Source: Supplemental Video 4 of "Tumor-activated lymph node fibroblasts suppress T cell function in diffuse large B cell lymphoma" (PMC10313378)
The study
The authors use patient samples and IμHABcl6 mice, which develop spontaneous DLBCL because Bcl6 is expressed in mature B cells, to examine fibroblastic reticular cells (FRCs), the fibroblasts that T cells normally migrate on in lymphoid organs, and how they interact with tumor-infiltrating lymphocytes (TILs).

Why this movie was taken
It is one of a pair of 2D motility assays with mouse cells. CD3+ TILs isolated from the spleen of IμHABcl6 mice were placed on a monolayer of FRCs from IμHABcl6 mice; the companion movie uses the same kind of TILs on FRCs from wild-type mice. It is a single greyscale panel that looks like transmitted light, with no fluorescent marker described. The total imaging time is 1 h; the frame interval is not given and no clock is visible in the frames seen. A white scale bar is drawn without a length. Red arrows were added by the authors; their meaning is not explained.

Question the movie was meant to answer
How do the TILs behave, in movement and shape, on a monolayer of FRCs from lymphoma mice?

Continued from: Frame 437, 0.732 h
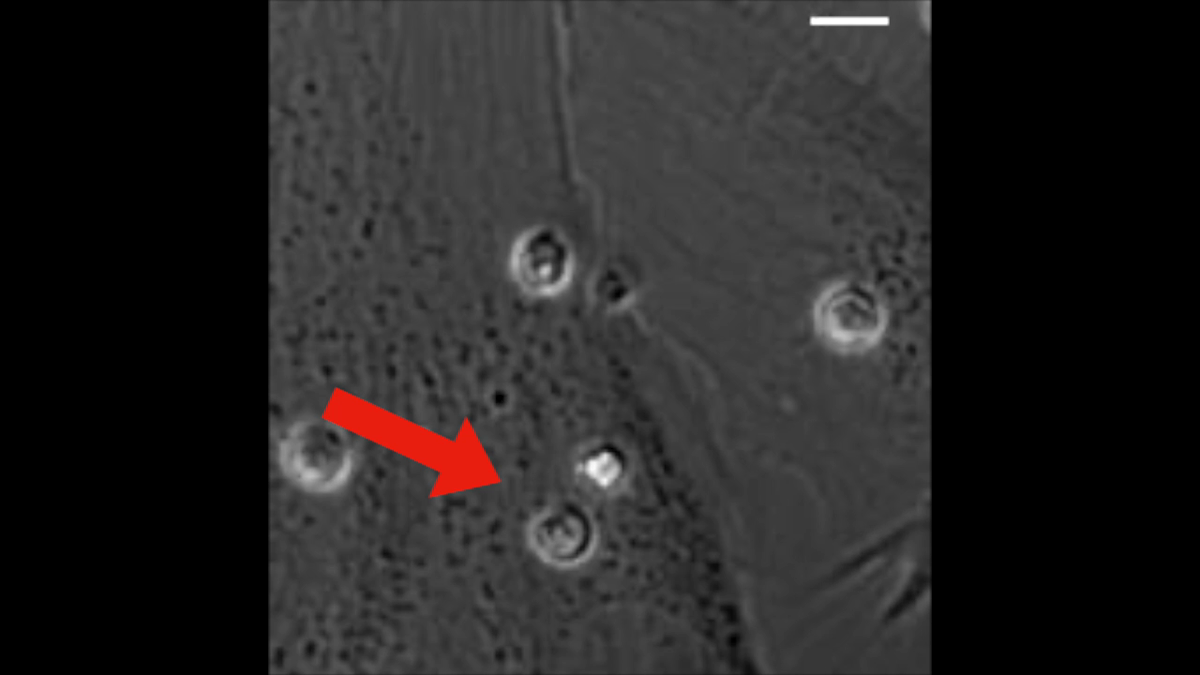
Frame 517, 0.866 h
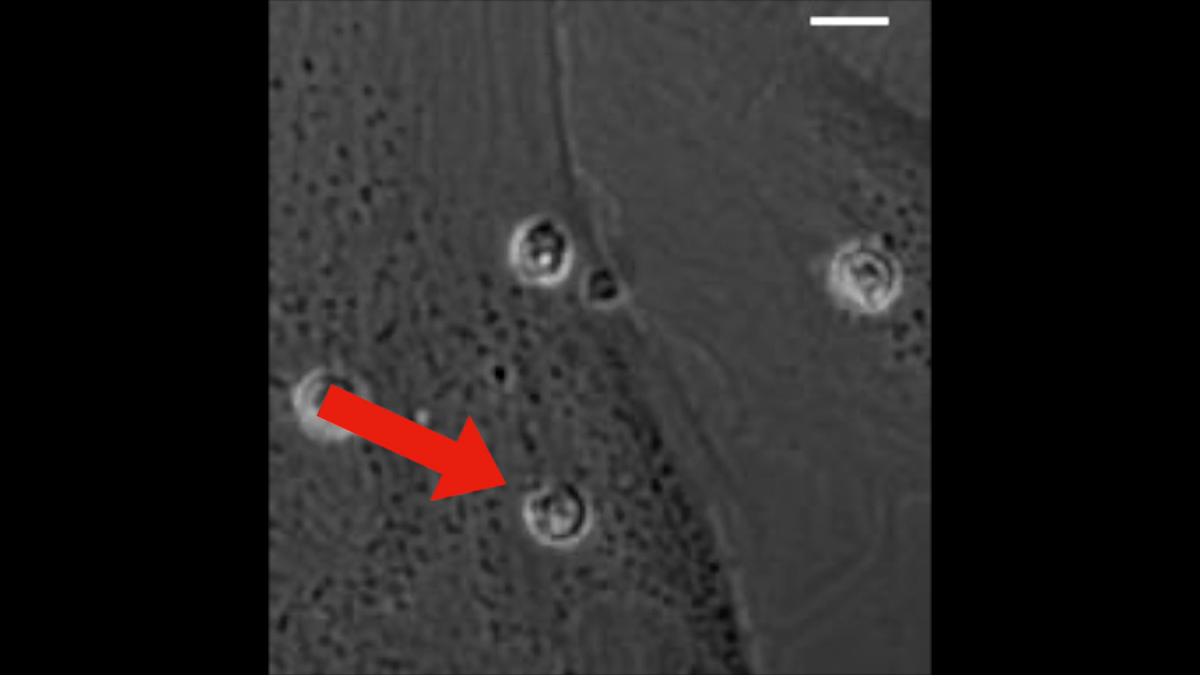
The arrowed TIL is mostly carried by the FRC rather than crawling on it. Over eight minutes it and a nearby dark vesicle shift about a third of a TIL diameter the same way, steadily, while cells at the FRC margin move less, so the FRC's cytoplasm is probably shifting or contracting beneath it. A gap in the TIL's rim, on a side where the rim has often been thin since it landed, widens and stays open for several minutes. No front extends and the body stays nearly round, so this may be a weak protrusion or bleb, or a tilt.

The first arrowed TIL moves farther, roughly half its diameter, and its rim frays again, supporting reversible cortical activity. The FRC's vesicle-rich patch beside it moves the same way by most of that distance, so much of this drift is probably passive. The settled edge TIL covers about 0.6 of a diameter; the FRC around it moves in the same direction by about half to three-quarters as much. The remainder may be sliding, rolling or weak crawling, without visible elongation.

Two refractile cells appear together early on, one of them well out of focus, and one such cell is then seen at new positions over the next minute before all are gone, so no lasting attachment formed. The dark streaks in the other FRC fade completely, consistent with a fold relaxing or being pulled flat.

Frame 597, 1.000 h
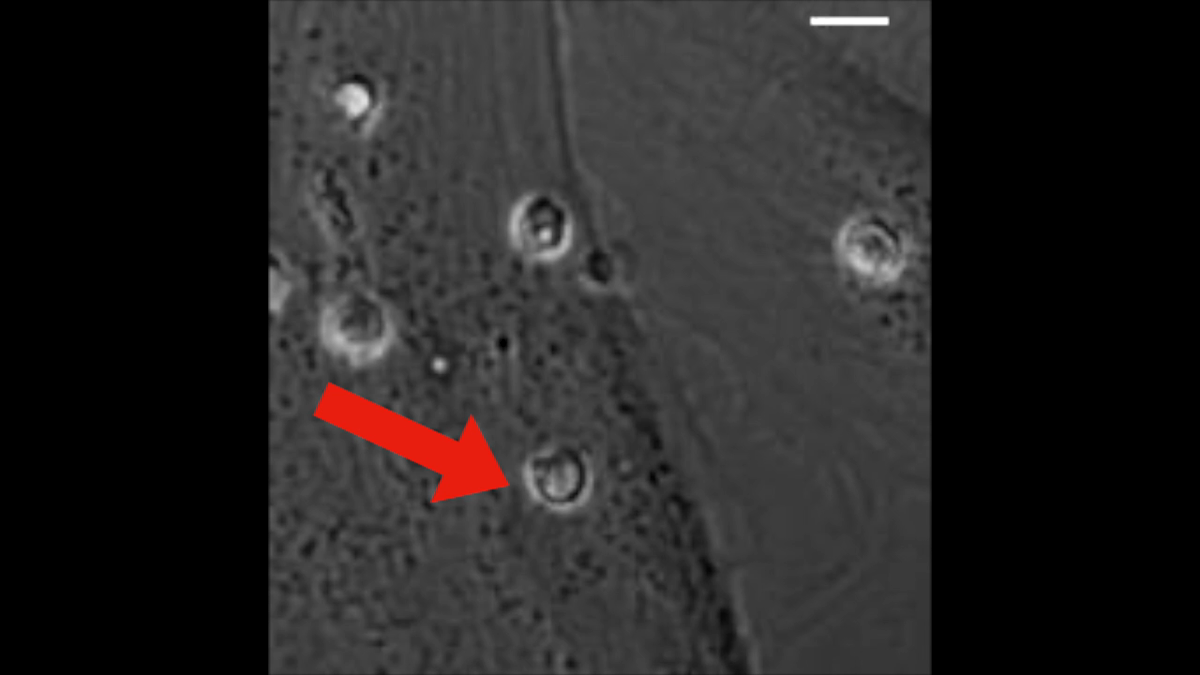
The TILs end the hour attached but unpolarised, and much of their late movement is probably passive. The arrowed cell shifts steadily by about half its diameter, but the nearby dark vesicle goes almost as far in the same direction, so the FRC beneath probably carries most of it. Its rim loosens and its interior rearranges, yet its body stays nearly round.

The settled edge TIL travels about a diameter, faster toward the end, without elongating. The FRC texture around it moves about half that distance in a similar direction, and a small bright particle beside it covers roughly two-thirds of it, so flow of the FRC's surface or cytoplasm explains at least half of the cell's path; slow sliding or rolling could add the rest. The first arrowed TIL moves about 0.4 of its diameter with its rim still frayed, and the FRC patch beside it follows by rather more than half as much.

A refractile cell and another round cell appear only at the end, so their attachment is untested. Contact here thus permits adhesion and weak rim activity without sustained crawling, but whether these FRCs cause that requires the wild-type comparison.

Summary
FRCs form a spread, mechanically active floor for TILs, which must adhere, polarise and keep turning over their contacts to crawl. At 0 h the first arrowed TIL is round, with only a small rim bump. It briefly ruffles or blebs, then between about 0.17 and 0.33 h swings back and forth by up to 0.4 of its diameter between views, without building a front; afterwards the swings subside. Other TILs arrive from suspension. Two slow abruptly and attach, near 0.17 and 0.31 h, while many sweep past along a similar line and leave. The recording refreshes about every 30 s, so shorter events are unseen. The second arrowed TIL attaches to vesicle-rich FRC cytoplasm; from about 0.51 to 0.63 h one side draws into a blunt point, then rounds up without the cell advancing.

From about 0.73 to 1.0 h this TIL and a nearby FRC vesicle shift almost together, so the FRC probably carries it. The first TIL also drifts farther, with the vesicle-rich patch beside it moving the same way. The edge TIL travels about 1.7 diameters without visibly elongating, but the FRC around it supplies roughly half of that. Adhesion and weak cortical activity therefore occur without sustained amoeboid polarity.

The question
On lymphoma-mouse FRCs, the attached TILs stay round or nearly so, with unstable rim irregularities and little sustained self-driven movement. Frames at 0.312, 0.470 and 1.000 h show the roundness; at 0.604 h the second arrowed TIL is the exception, pointed but not advancing. In the wild-type companion movie, arrowed TILs from the same kind of mouse repeatedly elongate, to about twice as long as wide, with tails and extended processes, and one travels about three and a half diameters in eight minutes. Here no attached cell exceeds about one diameter in eight minutes, and at least half of that is FRC motion. So the movie pair supports impaired polarisation and crawling on the lymphoma-mouse FRCs. The comparison rests on a few cells chosen by the authors, one field each, with no viability marker, and does not name the missing signal. On healthy lymph node stromal monolayers, blocking Gαi signalling abolishes both T cell polarity and movement, whereas blocking LFA-1 stops movement but spares polarity [PMC4865483]. Round, attached TILs therefore fit weak chemokine input better than loss of LFA-1 adhesion alone; over-strong adhesion, which also stops crawling there, or impaired TILs remain possible.

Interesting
1. The FRC appears to transport attached TILs: between 0.732 and 1.000 h the second arrowed TIL and a nearby vesicle move almost together. I am fairly confident of the shared motion, less of its cause. Bead tracking on FRCs, with myosin inhibited specifically in them, could separate contraction from TIL crawling.

2. The small cell on the FRC margin loses much of its bright halo between 0 and 1.000 h, and from about 0.55 h a faint rounded outline appears beside it. It could be flattening, slipping beneath the FRC, being engulfed, or blebbing and dying; defocus is possible. Confidence in the interpretation is low. Confocal z-stacks with membrane labels, a T cell marker and a death dye would distinguish these.

3. Attached cells may be anchored differently. The large cell beside the small one keeps its bright inclusion in nearly the same orientation from 0.312 to 1.000 h, whereas the first TIL's interior changes. A broad contact could prevent rotation while a small one permits pivoting. Confidence is moderate to low; contact-area imaging and integrin or ICAM-1 blockade would test it.

